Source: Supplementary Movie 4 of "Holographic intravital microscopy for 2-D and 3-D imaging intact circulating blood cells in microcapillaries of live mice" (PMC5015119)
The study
The authors use label-free holographic (quantitative phase) microscopy to image blood cells circulating in capillaries of the mesentery of living, anaesthetised BALB/c mice (13 weeks old for 2-D imaging). The exteriorised intestine is kept at 37 °C.

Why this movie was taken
It is part of the basic 2-D description of blood flow, here in bifurcating microcapillaries; no injection or other treatment is mentioned for it. Single panel, no dye. Colour gives dry mass density of haemoglobin inside red blood cells, calculated from optical phase delay, from white (0) through yellow and red to black (2.5 pg/µm²). Stationary signal from surrounding fat tissue and the plasma background have been subtracted computationally, so the picture shows what changes over time. It is a 2-D projection, so overlapping cells add up. Field of view 51.6 × 57.2 µm; scale bar 10 µm. Recorded at 1,000 frames per second; the printed clock runs from 0.001 to about 1 s. About half of the file's frames appear to be repeats.

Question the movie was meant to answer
How do red blood cells move through the branches of a capillary junction, and how does the haemoglobin mass in each branch behave over time?

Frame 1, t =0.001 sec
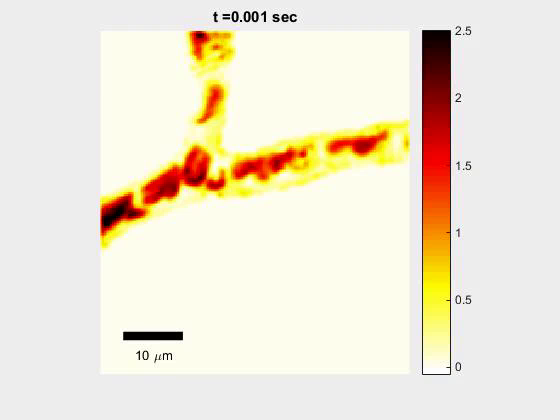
Three mesenteric capillary segments meet here. The lateral and opposite branches are about 6–8 µm wide, close to the diameter of a mouse red cell (around 6 µm), while the upper branch narrows to about 4–5 µm beyond its mouth, so cells must squeeze to enter it. Red cells therefore pass nearly in single file, bending their spectrin-supported membranes while plasma fills the gaps and lubricates the wall. The signal is haemoglobin mass per area, so it marks the oxygen carriers themselves; the endothelium and plasma are largely subtracted away. At a junction, pressure and resistance set the flow in each branch. In other microvascular networks, red cells often divide unevenly between daughter branches, because cells tend to follow the branch with more flow (PMC5114676). The movie asks how cells move through this junction and how the haemoglobin in each branch varies over time.

At this instant the cells are unevenly distributed. The upper branch holds one slender, curved cell between plasma gaps, with another group farther up. The lateral branch holds two elongated trains, while the opposite branch is packed and reaches nearly 2.5 pg/µm², probably from overlapping or edge-on cells. One compact cell occupies the junction beside a small hooked profile, perhaps a second cell deforming as it turns. The narrow, bent shapes suggest confinement and shear, but a single frame cannot show which branches feed the junction and which drain it.

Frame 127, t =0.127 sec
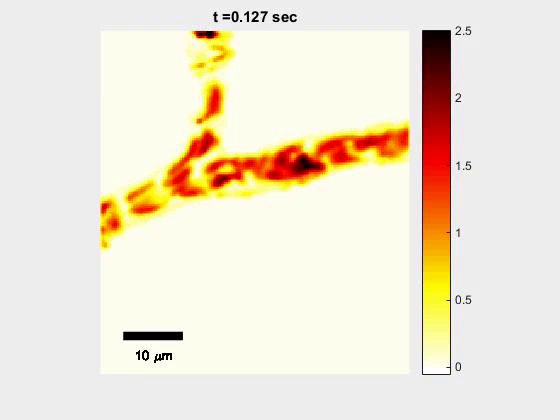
The lateral branch now looks like the feeder, with the upper and opposite branches draining the junction. Red cells run down the feeder at roughly 0.7–1 mm/s and leave through the opposite branch at roughly 0.6–0.8 mm/s. A curved cell enters the upper branch's mouth near 0.1 s and advances along it over the next 20 ms at only about 0.25 mm/s. At this spacing individual identities are inferred, but both outflows agree.

The cells divide irregularly. The upper branch's first cell and the group ahead of it leave by about 0.05 s, plasma fills the branch for some 50 ms, and then two cells follow in quick succession. The opposite branch empties, refills with a packed group, then thins again to slender profiles with plasma gaps, while the feeder becomes crowded. Haemoglobin delivery thus comes in pulses. The feeder's patch near 2.5 pg/µm² lies at one fixed place that also darkens when a single cell passes, so residual background probably adds to cell overlap there.

At the wall dividing the two outlets, cells stretch into bent, oblique shapes, and one now seems draped toward both outlets. Opposing drag there probably slows cells briefly until one stream wins.

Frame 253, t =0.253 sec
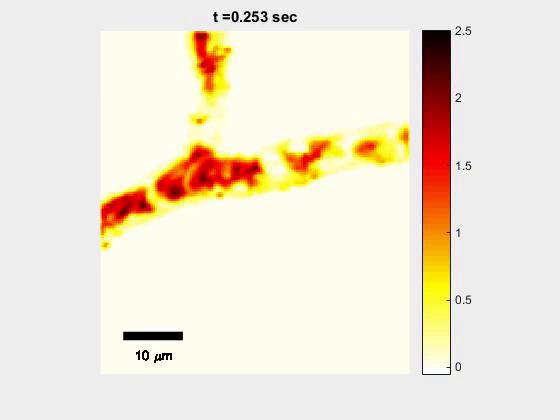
Red cells arrive as convoys, and the junction divides them unevenly. The tail of one packed train runs down the feeder at about 0.6 mm/s, followed by sparser cells, then a second train whose tail passes the same place about 90 ms later. This supports the lateral branch as feeder; two trains are too few to call a rhythm.

The upper outlet is much the slower: a compact cell and then a long, drawn-out one climb it at about 0.25 mm/s. Clusters leave the opposite branch at about 0.55–0.6 mm/s just past the junction and about 0.7 farther along, close to the feeder's own speed. That faster, wider outlet receives most of the cells, while plasma fills the upper branch's mouth between single cells. A narrow, slow branch would receive few cells even if nothing sorted them, so this alone does not prove phase separation.

In the opposite branch, cells lean slightly toward the side nearest the dividing wall, by about 0.3 µm farther along, leaving a little more plasma along the far wall. Perhaps the upper branch skims off near-wall fluid, shifting the remaining cells that way. Now another cell bulges into the upper mouth, its route undecided.

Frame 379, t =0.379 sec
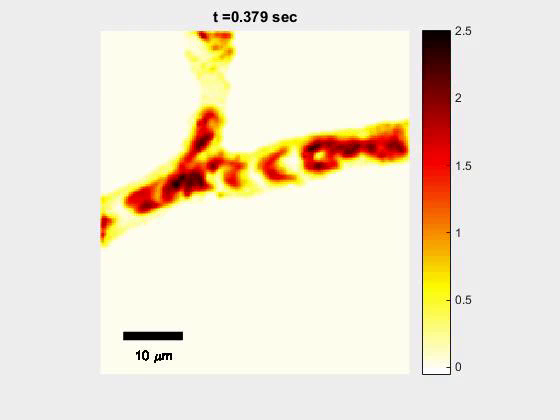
The junction settles its undecided cell in favour of the opposite branch: the red cell bulging into the upper mouth stretches obliquely across the dividing wall, then slides away over roughly 40–60 ms. The upper branch meanwhile clears its distal cells by about 0.31 s and carries almost only plasma, even though the feeder refills with a dense train. Its haemoglobin supply therefore does not simply follow arrivals; probably its weaker draw captures only cells passing close to its mouth.

A later cell bulges in and is captured, its front advancing at about 0.24 mm/s while its drawn-out body, about 10 µm long, still trails into the crowded junction.

Behind the train, separated feeder cells bend into parachutes with noses toward the junction. Faster midstream flow produces this shape, which independently supports the inferred direction. When crowded, cells overlap in two staggered rows, so single file is not constant.

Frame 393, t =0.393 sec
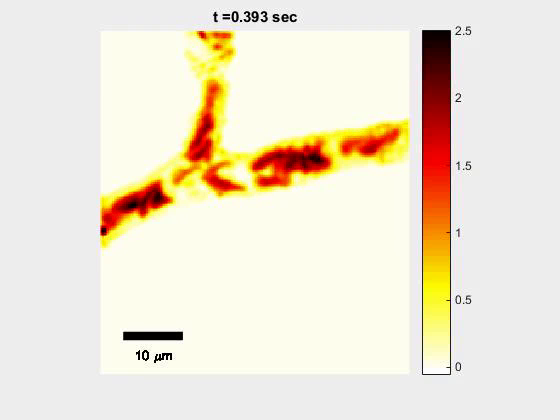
The upper branch now takes red cells in close succession. The captured cell pulls its thin tail off the dividing wall within about 6–10 ms, while its front advances at about 0.33 mm/s. The next cell bends into the mouth behind it, so the column reaches about 13 µm, probably two cells end to end. A thin arc still drapes over the dividing wall toward the opposite outlet, either a stretched part of that second cell or a separate thin cell. This branch is therefore plasma-filled only intermittently.

The cluster beyond the wall leaves at about 0.55–0.6 mm/s, and plasma opens behind it. A parachute-shaped cell reaches the junction at about 0.65 mm/s, its route unsettled.

Upstream, the train shortens by about 4 µm, because its rear moves at nearly 1 mm/s while its front runs at about 0.6. Cells are thus packing closer rather than gaining haemoglobin; the feeder widens modestly toward the junction, which probably helps slow its leaders. The train's darkest part lies where the feeder always reads high, so overlap is not its only cause.

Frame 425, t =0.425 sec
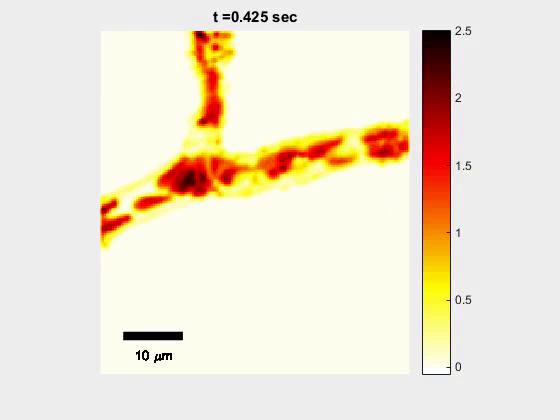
The opposite branch now wins almost every cell. The thin arc on the dividing wall proves to be a separate red cell, not part of the captured one, and it slips into that outlet. The parachute-shaped cell follows at about 0.6–0.75 mm/s, keeping its nose forward.

The upper branch receives no new cell. Its column's tail creeps at about 0.1 mm/s, then at roughly 0.2–0.3, while its front runs ahead. The column stretches to at least 15 µm, and plasma fills the mouth behind it.

The feeder train reaches the junction and compacts from about 13 to 9 µm as its front slows to about 0.45 mm/s and its rear holds near 0.65. The signal again nears 2.5 pg/µm², probably from overlap as flow splits between the outlets. One slender cell pulls ahead near the far wall, so any lean toward the dividing-wall side is only a tendency. The cluster's bulk leans toward the opposite outlet, but its final split is unsettled.

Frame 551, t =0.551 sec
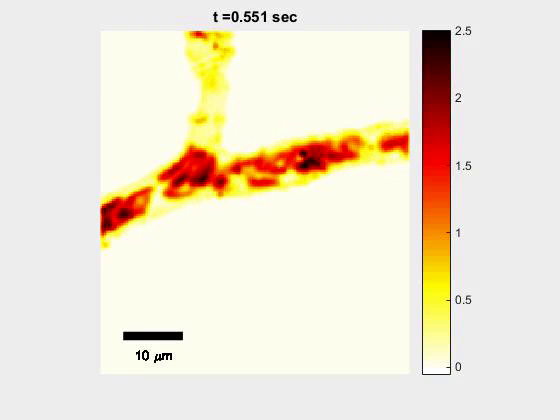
Red cells go almost entirely one way: across these 126 ms I can follow only one new cell through the upper branch, while the opposite branch takes nearly all of several feeder trains. The waiting cluster joins that outlet within about 25 ms. Slender cells in one or two rows follow it, and more packed groups come behind. The outlet now carries a dense group beyond a plasma gap 1–2 µm long.

The upper branch's old column clears at roughly 0.3 mm/s. A slender cell, apparently arriving along the feeder wall on that branch's side, then enters, supporting capture from the nearby stream. It advances at 0.15–0.2 mm/s in the mouth and about 0.25 beyond it, probably as the funnel narrows and opposing drag ends.

A later cell reaches almost the same position, yet 22 ms on no cell has advanced up the branch. It probably slipped back toward the other outlet, so entering the mouth does not guarantee capture. Plasma again dominates there, with crowded cells pressed below.

A fixed speck on the mouth's wall may have exaggerated the earlier column's creeping tail.

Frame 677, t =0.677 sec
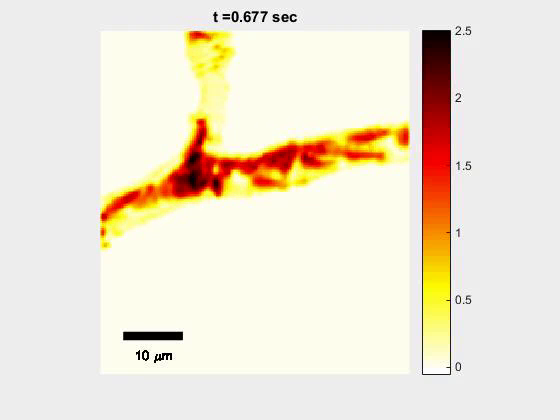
The upper branch keeps drawing red cells one at a time, and the opposite branch takes the rest. One cell leaves the crowded junction, rounds into a cap with its nose pointing up the branch, and reaches the far end about 100 ms later at a steady 0.2 mm/s or so. This confirms outflow there, slightly slower than most of my earlier estimates, with plasma behind the cell.

The next candidate bulges at the mouth for 20–40 ms but never advances; it joins the packed group in the opposite outlet. This supports my view that entry does not guarantee capture. A third cell hooks in and now stretches about 8 µm along the mouth's dividing-wall side, probably sheared between near-wall flow and the pull of the crowd. Its route is unsettled, and its tip overlaps the fixed speck, so its true reach is uncertain.

The feeder goes from dense train to scattered cells, yet the junction again nears 2.5 pg/µm². Overlapping cells at the split probably keep haemoglobin high there briefly after supply thins.

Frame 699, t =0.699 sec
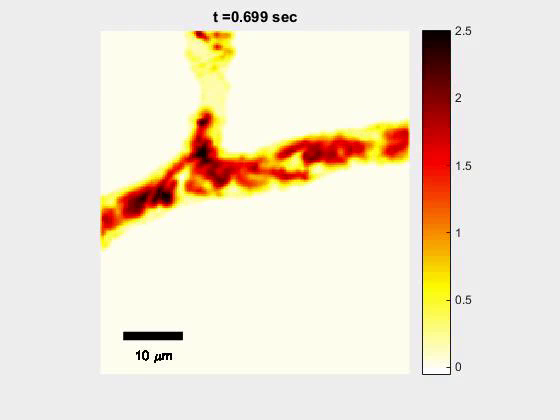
The dividing wall now holds a red cell between the two outlets, while the opposite branch carries off the crowd. That packed group lingers for about 10 ms, then leaves at about 0.5 mm/s, taking its near-2.5 pg/µm² overlap with it and leaving a small plasma gap behind. The cell in the upper mouth advances its tip only about 1 µm in 22 ms, much slower than a captured cell. As the group moves away, a thin strand stays drawn out along the wall from the mouth toward the departing cells. Tip and strand span about 14 µm, which could be one cell pulled both ways or two cells end to end.

Feeder cells arrive at about 0.5 mm/s and press into the mouth's base behind the held cell. They may eventually push it upward, but its route remains unsettled. The feeder and the opposite outlet have both slowed, from roughly 0.6 to 0.5 mm/s near the junction. The crowd may be raising resistance, though a fall in inflow would look the same. Another dense train follows, so supply has recovered.

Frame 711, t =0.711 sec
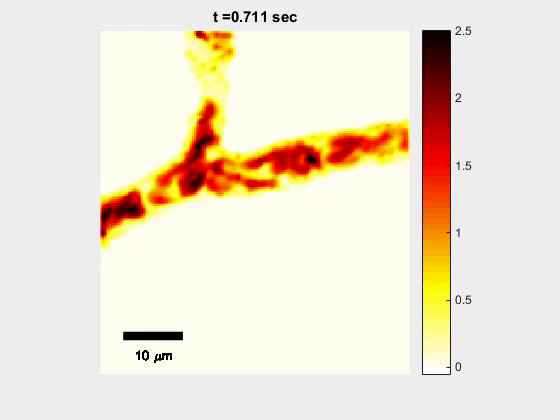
The junction now appears to free its held red cell into the upper branch. The cell's tip climbs about 1.7 µm in 12 ms (roughly 0.14 mm/s, about three times its earlier pace), and a shoulder behind it rises at about 0.2 mm/s as plasma opens on the feeder side. That shoulder is probably a second cell following or pushing from below, but capture is not complete.

The packed group leaves through the opposite branch at about 0.5 mm/s and breaks contact with the strand on the dividing wall, probably weakening the pull on the held cell. The strand's outer end still edges toward that outlet, so tip and strand now span about 17 µm. That favours two or more cells going separate ways over one stretched cell.

New cells follow the group at about 0.5 mm/s, including the dense cell passing beneath the mouth. The feeder train compacts again, its front near 0.5 mm/s and its rear about 0.65, while the next train closes in at about 0.75.

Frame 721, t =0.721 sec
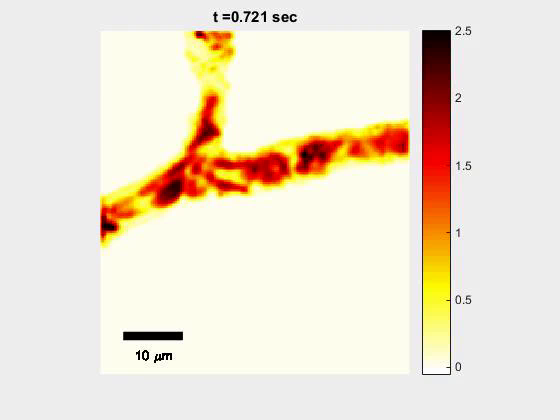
The dividing wall is now separating its red cells in earnest. The part in the upper branch climbs only about 1 µm in 10 ms (roughly 0.1 mm/s), while the strand's outer end runs into the opposite outlet at about 0.35 mm/s. Together they now span about 20 µm, more than three resting cell widths. The bridge at the corner has thinned but not visibly broken, so these are most likely separate cells still overlapping there. Plasma widens beneath the upper shoulder, and no feeder cell is pushing from below now, which weakens that idea.

I suggested that losing the packed group would ease the pull, but the outer end has sped up, so passing flow probably supplies the drag. Beside it, the dense cell tapers into a teardrop at about 0.45 mm/s, and a paler cell ahead moves at about 0.6 and catches the departing group.

Upstream, the next train has slowed to about 0.55 mm/s, matching the one ahead across a 1–1.5 µm plasma gap, and its leading cells bunch and overlap.

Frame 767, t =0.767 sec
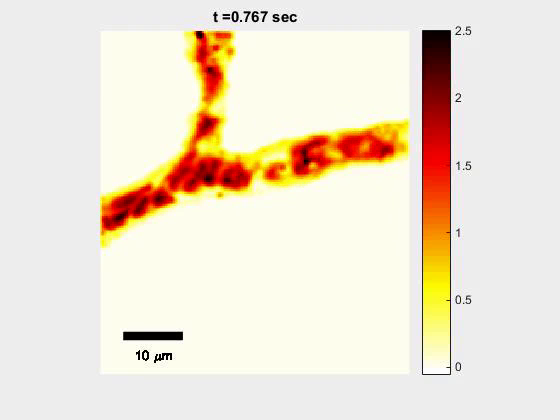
The upper branch captures its held red cell, or closely paired cells, and begins taking the next. The bridge over the dividing wall parts within about 8 ms, confirming separate cells. The upper column jumps about 2.5 µm in that time (roughly 0.3 mm/s), before any cell presses behind it, then climbs at 0.15–0.2 mm/s. Release from opposing drag therefore explains its escape better than pushing from below.

A feeder cell then turns into the mouth, its front rising at about 0.2 mm/s. It bends into the same triangular shape as its predecessor, probably because shear at this corner draws its tail along the dividing wall. The tail still overlaps the crowd, so capture is not complete.

The opposite branch clears the strand and teardrop, carries slender cells in two parallel rows, then fills with the next packed group at about 0.55 mm/s. The feeder train's rear slows from nearly 1 to about 0.7 mm/s as it crowds the split. The following cells, at about 0.8 mm/s, halve the plasma gap from 5 to 2 µm.

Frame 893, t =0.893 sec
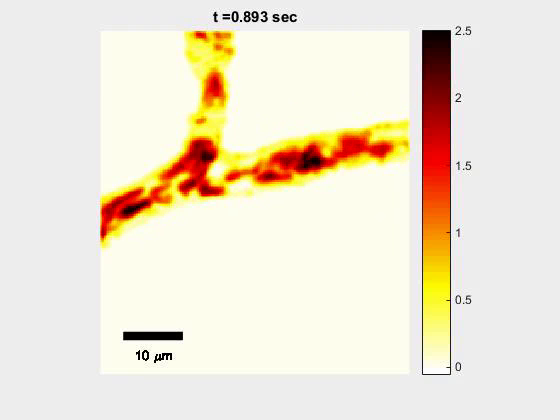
The upper branch now captures red cells one at a time, at short and fairly even intervals. The triangular cell frees its tail from the dividing wall within about 22 ms, and two more cells follow it up the branch, passing roughly 50 ms apart with plasma between them. One cell per 126 ms was therefore a lean spell, not this branch's fixed share.

Each cell advances at about 0.2–0.3 mm/s, and the latest reaches about 0.35 after leaving the mouth. It is first a cap with a forked rear, then a bullet with its nose up the branch, as expected when faster midstream flow pulls the centre ahead of the rim.

All three branches have sped up together: cells near the junction run at about 0.7 mm/s in the feeder, up from about 0.5, and at nearly 0.3 in the upper branch, up from 0.2. Higher inflow therefore probably contributes to the quicker captures. The upper branch's estimated share of the haemoglobin flow also rises, from about a tenth to a seventh, perhaps because more cells arrive near its mouth. The opposite outlet still takes most of the supply, but a plasma gap of about 5 µm appears in it before cells refill it.

Another cell now fills the mouth, with a strand along the dividing wall; they span about 11 µm, possibly two overlapping cells, and their route is unsettled.

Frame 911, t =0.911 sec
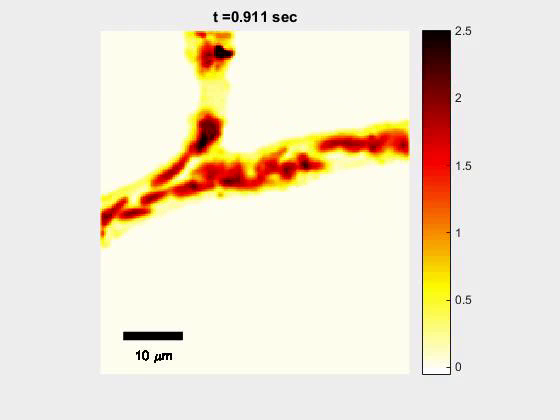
The upper branch draws in the next red cell while faster flow into the opposite branch holds back the material behind it. The front climbs about 4 µm in 18 ms (roughly 0.23 mm/s), but the strand's outer end edges the other way at only about 0.1 mm/s. Tip and strand lengthen from about 11 to 15 µm and thin at the corner. By analogy with the earlier bridge that parted, they are probably two overlapping cells, though no break is visible yet.

Cells initially touching the mouth's underside detach within about 4 ms and leave through the opposite outlet at 0.7–0.8 mm/s, faster than the 0.6 or so usual just past the junction. The upper bullet still travels at only 0.25–0.3, so extra flow seems to favour the opposite outlet, perhaps because its packed group has cleared. Feeder cells pass below the mouth without entering, and the next train closes up at about 1 mm/s.

The near-black patch beside the bullet appears within 2 ms, so it is more likely overlap with residue or a phase error than haemoglobin gain.

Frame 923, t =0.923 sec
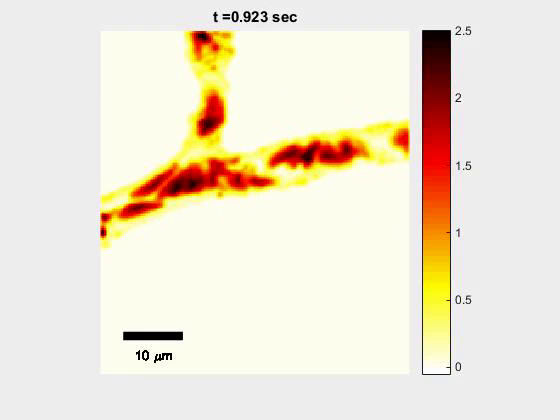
The upper branch completes its capture, and the opposite outlet takes the other half of the bridge. The bridge parts about 4–6 ms into this interval, confirming separate red cells. The captured cell climbs at about 0.3 mm/s throughout, with no clear jump at release. The strand is what changes pace: its outer end crept at about 0.15 mm/s, then runs down the dividing wall at roughly 0.4. It was therefore probably the more restrained partner this time. A slender cell farther from that wall travels at about 0.7 mm/s.

Plasma fills the mouth behind the captured cell as the junction group passes below. That group's rear moves at about 0.7 mm/s and its front at 0.45, so its cells overlap more and locally approach 2.5 pg/µm². Upstream, the train shortens from about 19 to 16 µm, and another cell follows after about 5 µm of plasma.

The near-black patch vanishes within 2 ms and partly flickers back, further evidence against a real haemoglobin gain.

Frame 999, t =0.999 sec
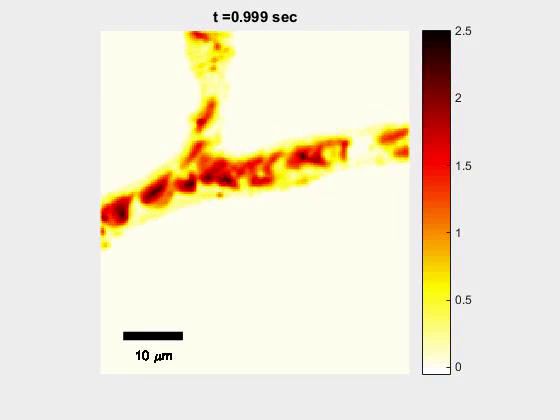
The upper branch keeps taking red cells singly, but its newest recruit moves slowly. The previously captured cell climbs at about 0.3 mm/s, then leaves the visible branch; its apparent pause near the far end overlaps the fixed residue. Behind it, a slender cell hugs the dividing wall and advances at only about 0.1 mm/s, reaching roughly 0.2 in the last 14 ms. It remains slow after plasma separates it from the crowd, so opposing drag alone cannot explain its pace; slow near-wall flow in the wide mouth probably contributes. Another cell now enters about 50–60 ms after it, still overlapping the junction crowd.

The opposite branch carries the packed group away at about 0.65 mm/s. After a plasma gap near 0.96 s it carries a second convoy, then receives compact cells separated by plasma. Upstream, a 5 µm plasma gap follows the feeder train.

Over this second, the junction turns irregular supply into two unequal pulsed streams: haemoglobin reaches the opposite branch mostly in convoys, but the upper branch mostly in single cells separated by plasma.

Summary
One feeder capillary supplies two outlets, and red cells, the haemoglobin carriers, fold and stretch to pass the wall dividing them. Feeder cells arrive in irregular trains, slowing from about 1 mm/s upstream to 0.5–0.7 near the junction, some bent into parachutes with noses toward it. At 0.001 s the opposite branch is packed while the upper branch, only 4–5 µm wide, holds one slender cell between plasma gaps. Around 0.393 s a column of probably two cells fills the upper branch; from 0.425 to 0.551 s nearly every cell goes the other way. At 0.699 s cells straddle the dividing wall, and by 0.767 s their bridge has parted, sending separate cells into different outlets. From about 0.78 to 0.93 s the upper branch takes a cell about every 50 ms, and a second bridge parts by 0.923 s. At 0.999 s single cells still enter it slowly. Upper-branch cells usually travel at 0.2–0.3 mm/s. Opposite-branch cells leave at about 0.45–0.8 mm/s and reach 0.6–0.9 farther along. Narrowness and slow flow probably explain much of the upper branch's small share.

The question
The movie answers much of it. The feeder divides into two outlets, cells deform at the dividing wall, and most take the opposite branch. Haemoglobin mass per vessel length rises and falls within tens of milliseconds: about 3–7.5 pg/µm in the opposite branch (median 5), mostly convoys, and 0.2–3.7 in the upper (median 1.2), mostly single cells or short columns. Mass times speed gives the upper branch roughly a tenth of the haemoglobin leaving, from 5 to 16% in different stretches; the two outlets together match the feeder within about 10%. These are estimates from the displayed scale. Peaks near 2.5 pg/µm² probably reflect overlap, plus a fixed bright spot in the feeder. Plasma flow is invisible, so extra sorting of cells (phase separation) is not proven, and one second at one junction cannot establish a stable split or rhythm.

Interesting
First, cells linger at the dividing wall, and some enter the upper mouth without being captured (0.551, 0.677 s). In living vessels elsewhere, lingering at a junction's apex is known and alters downstream partitioning (PMC13351919), but a larger microfluidic junction at low haematocrit showed no local effect (PMC11480766). Lingering here is well supported, redirection of followers is a guess; comparing the next cell's route with and without a lingerer, at several junctions, would test it.

Second, trains shorten near the junction because rear cells outrun leaders (0.393–0.425, 0.923 s). The feeder widens there only modestly, from about 6 to 7 µm, so some other resistance or an unseen change in depth probably contributes. Compaction is fairly certain, its cause is not; 3-D vessel geometry with tracer-measured plasma velocity would help.

Third, the junction slows as a whole while crowded cells straddle the wall (about 0.66–0.74 s), then all three branches speed up together by about 0.8 s. Held cells could briefly raise resistance, or upstream pressure could have dipped. The speed change is well supported, its cause is open; recording arterial pressure and neighbouring capillaries at the same time could separate the two.

